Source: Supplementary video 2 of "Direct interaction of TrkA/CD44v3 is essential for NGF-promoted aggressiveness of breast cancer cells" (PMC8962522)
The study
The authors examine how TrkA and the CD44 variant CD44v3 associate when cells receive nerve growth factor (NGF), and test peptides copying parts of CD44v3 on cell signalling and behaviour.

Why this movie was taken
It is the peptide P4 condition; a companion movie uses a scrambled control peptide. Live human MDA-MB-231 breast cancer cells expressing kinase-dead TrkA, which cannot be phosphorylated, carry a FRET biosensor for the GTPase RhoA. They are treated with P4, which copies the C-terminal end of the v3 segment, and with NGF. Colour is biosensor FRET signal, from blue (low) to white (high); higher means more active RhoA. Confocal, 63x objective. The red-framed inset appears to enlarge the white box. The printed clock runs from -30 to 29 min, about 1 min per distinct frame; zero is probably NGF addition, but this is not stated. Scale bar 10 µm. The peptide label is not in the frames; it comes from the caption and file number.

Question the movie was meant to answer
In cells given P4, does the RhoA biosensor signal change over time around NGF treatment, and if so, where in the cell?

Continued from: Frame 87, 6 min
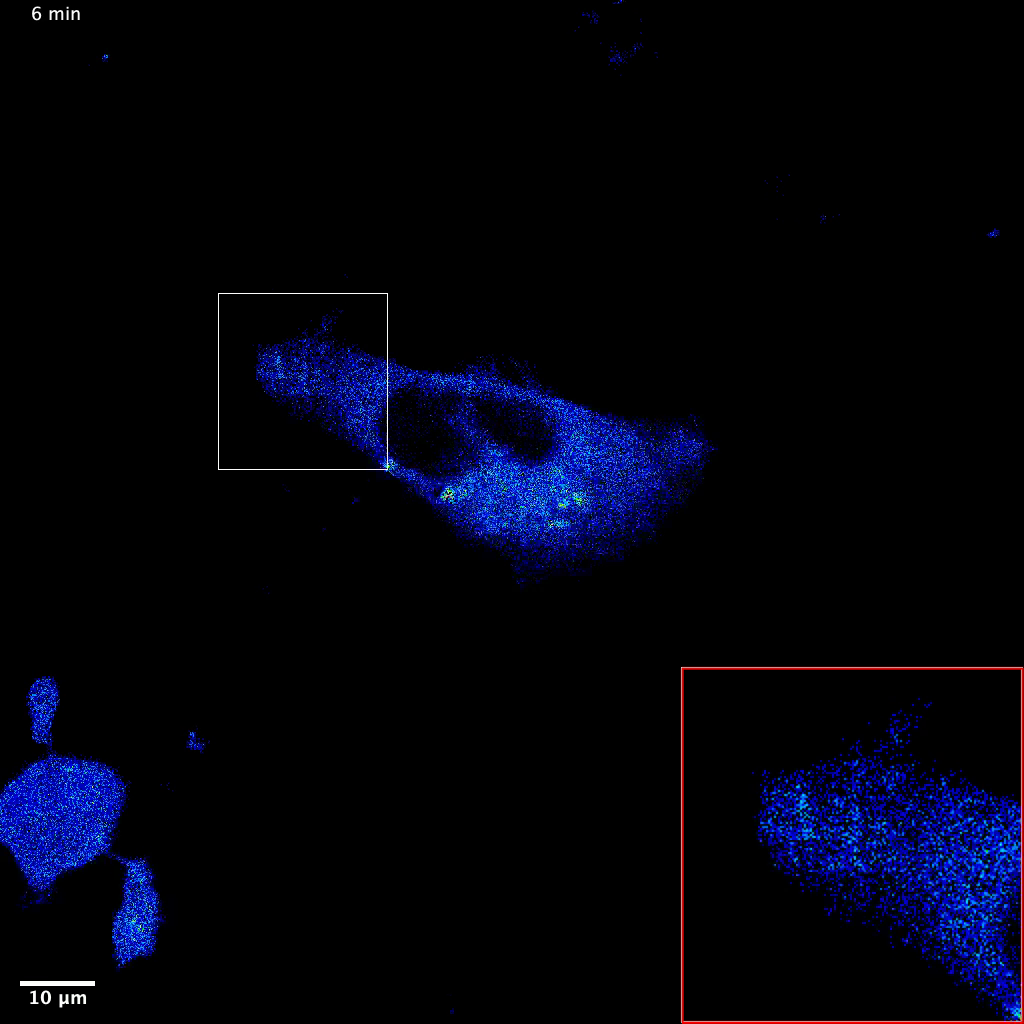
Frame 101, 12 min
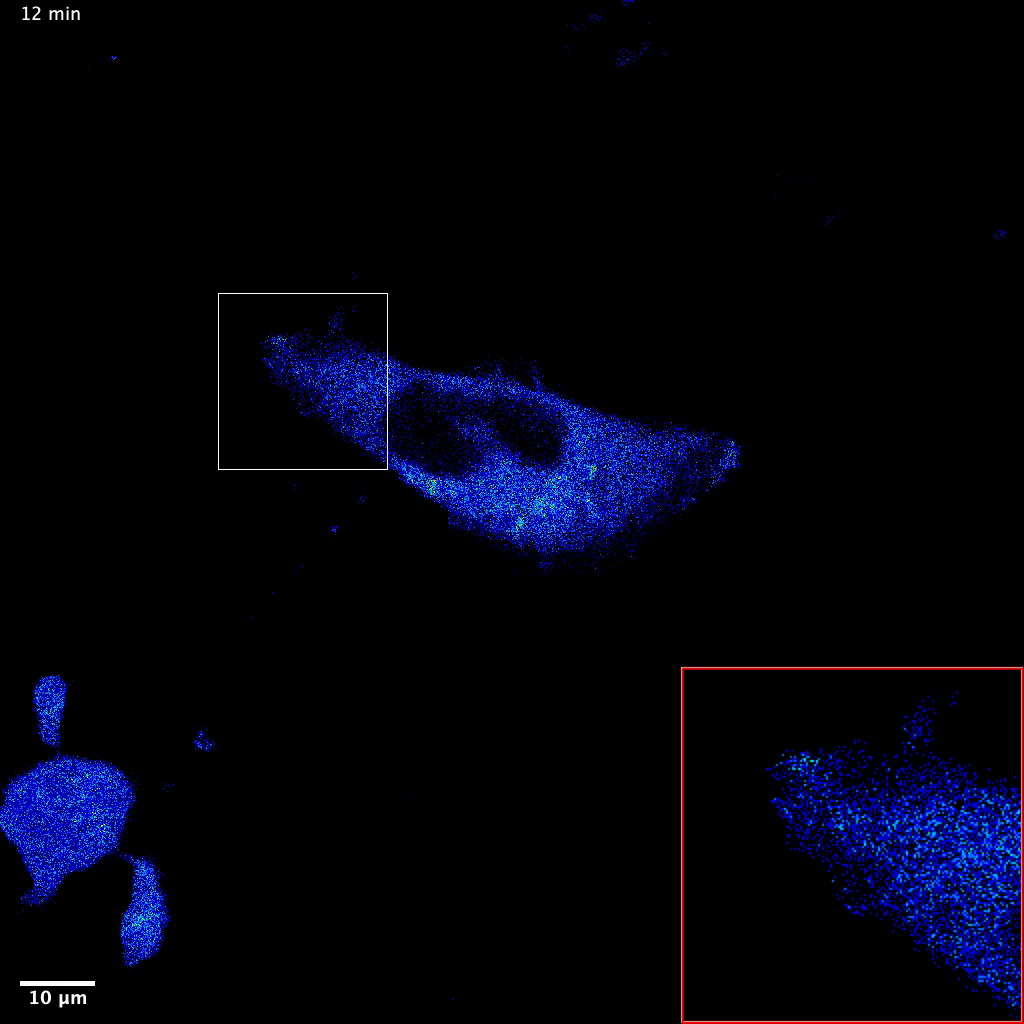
The cell keeps cycling its edges without a clear rise in RhoA signal, and 12 minutes after the probable NGF addition this makes the slower cell-wide response I left open less likely. In earlier work on kinase-dead cells, NGF joined TrkA to CD44 within 5 min (PMC4496399), so a response had time to begin, but this is one cell and P4 cannot be credited with blocking anything.

The protrusion tip sharpened into a dim point by 8 min with modest signal just behind it, became blunt and weakly raised at 10 to 11 min, then was two-cornered at 12 min with signal confined to one corner. Allowing for drift, it made no net advance. The corner spot could be brief RhoA activation or a ruffle holding more sensor.

The opposite end, in contrast, has extended about 3 µm with a slightly raised rim, while parts of the lower margin drew in by 1 to 2 µm without a peak. The patch at the protrusion base has travelled about 3 µm along the margin toward the cell body, and the perinuclear patches again regrouped, brightening at 8 and 11 min and fading by 12, as expected of mobile membranes.

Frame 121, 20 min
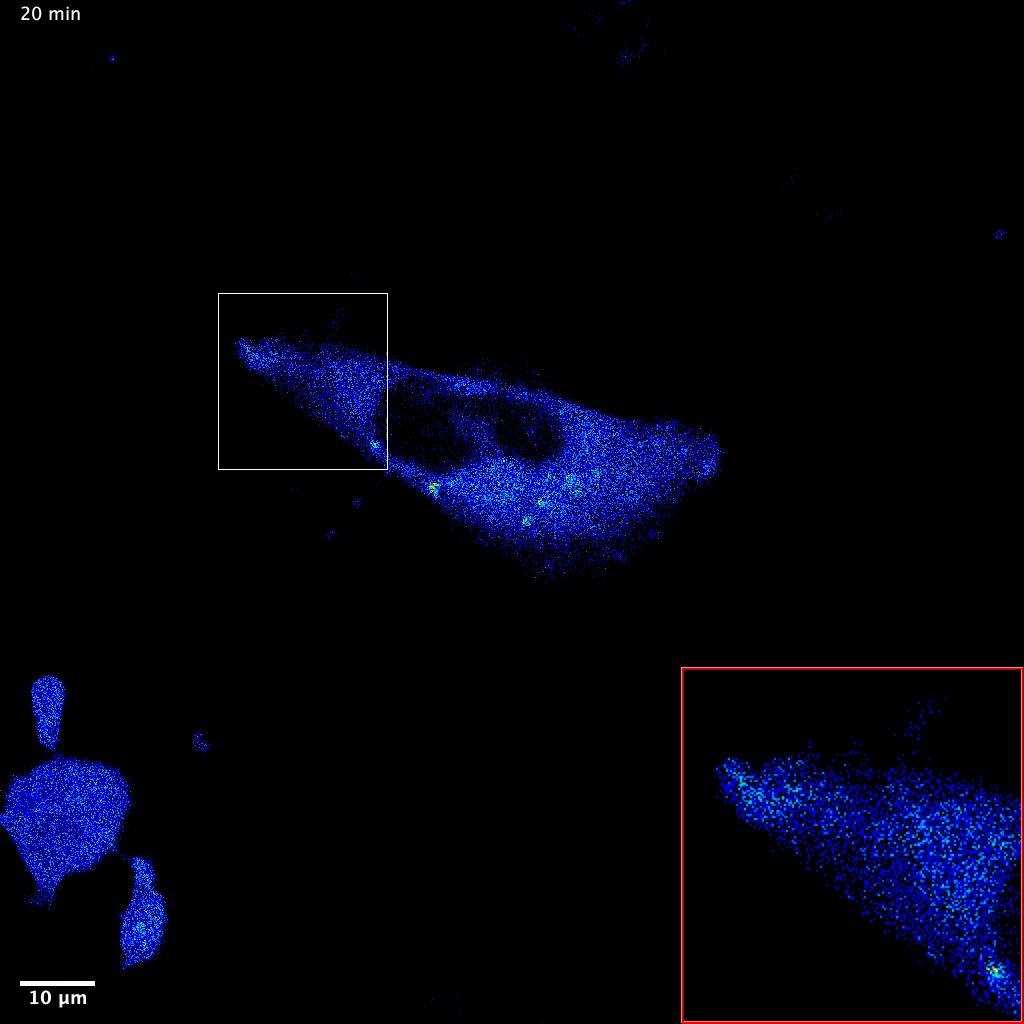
The cell polarises its movement, pushing the protrusion forward while its opposite end retracts, but it shows no cell-wide RhoA rise 20 minutes after the probable NGF addition. Allowing for drift, the tip advanced about 4 µm, nearly all between 15 and 19 min, as its broad end narrowed and the lower flank straightened. Its signal stayed modest during this advance and became strongest at 20 min, in a compact finger, once forward movement had slowed. RhoA may therefore rise as extension ends, as at the knob before zero, though a narrower tip could also be thicker and hold more sensor.

The opposite end re-extended to a signal-rich knob at 17 min, then withdrew about 3 µm by 20 min with its signal still raised, among the strongest seen at that end. Active RhoA could be driving contraction there, with the same caution about thickness; nearby, the faint lower margin spread.

A compact spot moved along the lower margin from beside the nucleus at 13 min to the protrusion base by 16 min, about 6 µm, and has since shuttled within 1 to 3 µm. Travel like this fits mobile, sensor-carrying membrane better than a fixed RhoA zone. Another spot stayed nearly in place beside the nucleus.

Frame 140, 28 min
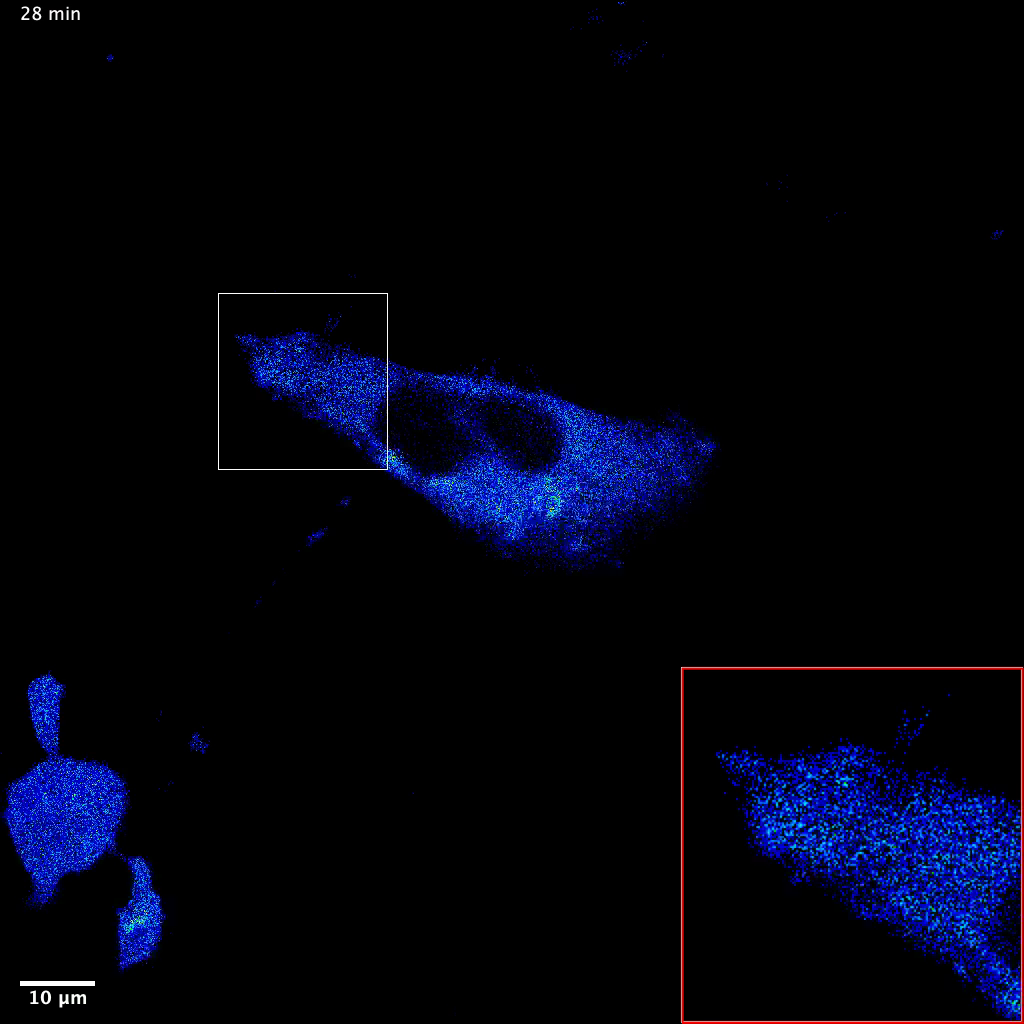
The cell broadens its protrusion without a net advance of the tip, and still shows no sustained cell-wide RhoA rise 28 minutes after the probable NGF addition. The finger's compact signal evened out by 22 min as a faint sheet filled the lower flank, probably through actin-driven spreading, and the tip crept forward by just under 1 µm to 25 min. Signal at the tip then rose sharply at 26 to 27 min as the tip drew back by more than 1 µm. This is the strongest tip peak since zero, similar to the knob at -9 to -8 min and weaker than the one at -7 to -6. RhoA-driven contraction would fit a rise as the edge withdraws, as before zero, but thicker cytoplasm would look alike. By 28 min the end was squared with one pointed corner and signal extended more evenly through the protrusion.

Parts of the lower margin draw in by about 1 µm without a clear peak, while the opposite end becomes pointed.

The spot at the protrusion base shuttled within about 2 µm until 26 min, but at 27 min a bright spot lay 3 to 4 µm further into the protrusion, and by 28 min a diffuse patch lay back at the base, again as mobile membrane would. The neighbour, too, gains a brief-looking bright streak in one lobe.

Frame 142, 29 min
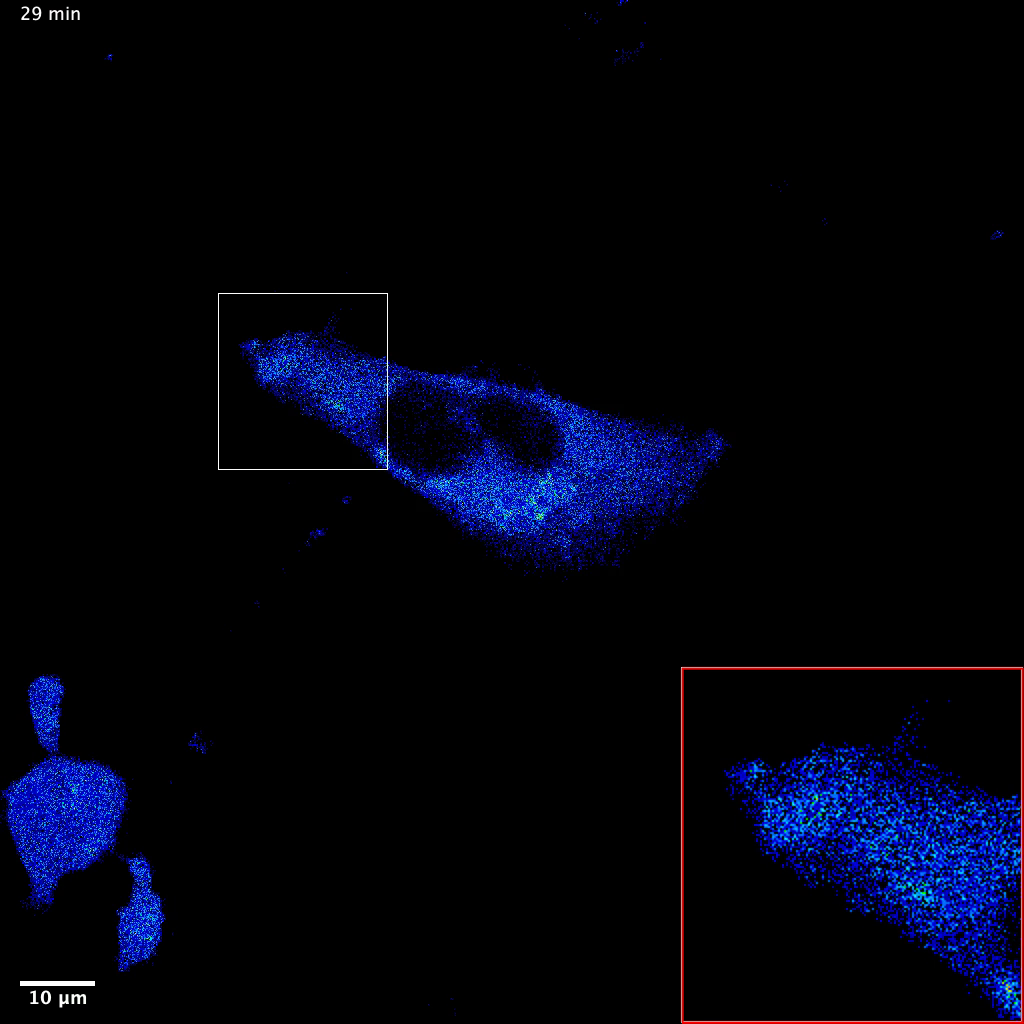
The cell ends the recording still remodelling both ends, with no sustained cell-wide RhoA rise 29 minutes after the probable NGF addition. Sensor signal has gathered again just behind the protrusion's blunt end, while the pointed corner drew back by less than 1 µm. This resembles the tip peaks seen before zero, so it could be another brief RhoA pulse or thicker cytoplasm holding more sensor. The opposite end extended about 1 µm and its rim smoothed, without a clear peak.

The patch at the protrusion base weakened, and the perinuclear patches regrouped into smaller spots, as mobile, sensor-carrying membrane would. The neighbour's bright streak has gone, confirming that it was brief.

Over the hour, this cell's local signals rise and fall similarly before and after zero. That would fit P4 preventing an NGF response through kinase-dead TrkA, but showing it requires the scrambled-peptide cells and measurements across many cells.

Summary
RhoA switches between an inactive GDP-bound and an active GTP-bound form, and the active form drives contraction through ROCK and actin assembly through formins. In this breast cancer cell the mean biosensor signal stayed low and nearly flat throughout, while the edges never stopped remodelling. Before zero, the protrusion spread and advanced, forming tip knobs at about -21 to -16 and -11 to -8 min. It then withdrew about 4 µm between -8 and -5 min, and the tip signal reached its highest level of the movie at -7 to -6. That signal faded from about -3 min, and the tip flattened by 2 min. Afterwards tip signal was modest at 6, 11 and 20 min and stronger at 26 to 27 and 29, with the main advance at 15 to 19 min. The cell lengthened by about 8 µm up to -10 min, lost most of that by zero, and ended about 7 to 8 µm longer than it began, so most of the lasting lengthening followed zero. Patches beside the nucleus and at the protrusion base moved and regrouped, as sensor-carrying membrane would. Tip signal was higher when the tip withdrew than when it advanced, both before and after zero (correlation with tip velocity about -0.65). That fits RhoA-driven contraction, which other migrating cells also show during retraction (PMC10724141), but a withdrawing tip is probably also thicker.

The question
RhoA sensor signal changed locally over time, mainly at the protrusion tip and in patches beside the nucleus and at the protrusion base. I saw no sustained rise, cell-wide or local, that began with the probable NGF addition. The -8 min frame shows a baseline tip peak, 2 min a dim tip, 12 min a small corner spot, and 29 min raised signal behind the tip; the later peaks stayed below the strongest one before zero. The movie answers the question partly: it describes one cell, and thickness or sensor amount could affect the signal. In the scrambled-peptide companion, tip and margin signal is much stronger, rising at the tip to its highest at about 20 to 22 min on that movie's own clock, with little cell-wide change. That contrast fits P4 damping a local response. However, it compares two cells, the companion has no frames before its zero, and neither a shared display scale nor the timing of NGF and P4 is stated, so it cannot show that P4 blocks a response.

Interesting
The protrusion tip produces recurring signal peaks without the probable NGF stimulus, strongest as it stalls or withdraws. They could reflect intrinsic RhoA pulses coupled to contraction. I am fairly sure of the recurrence and of the link to withdrawal, but unsure that it is RhoA activity. Ratio imaging with a binding-dead sensor and a volume marker, then ROCK or formin inhibition, would test it.

The nucleus appears as one indented sensor-poor area at -30 min, but a faint band of signal divides it from about -15 to -12 min and persists to the end. This could be a deepening nuclear fold as the upper margin draws in and the cell elongates, or a shift in focal plane. My confidence is low to moderate; z-stacks with DNA and lamin markers would decide.

The neighbour shows no sensor-poor nucleus, yet keeps remodelling, and two stalked lobes persist throughout. It could be a nucleus-free cell fragment, or be imaged away from its nucleus. I am unsure; a DNA dye and z-stacks would tell, and photobleaching could test whether the lobes exchange cytoplasm with the body.

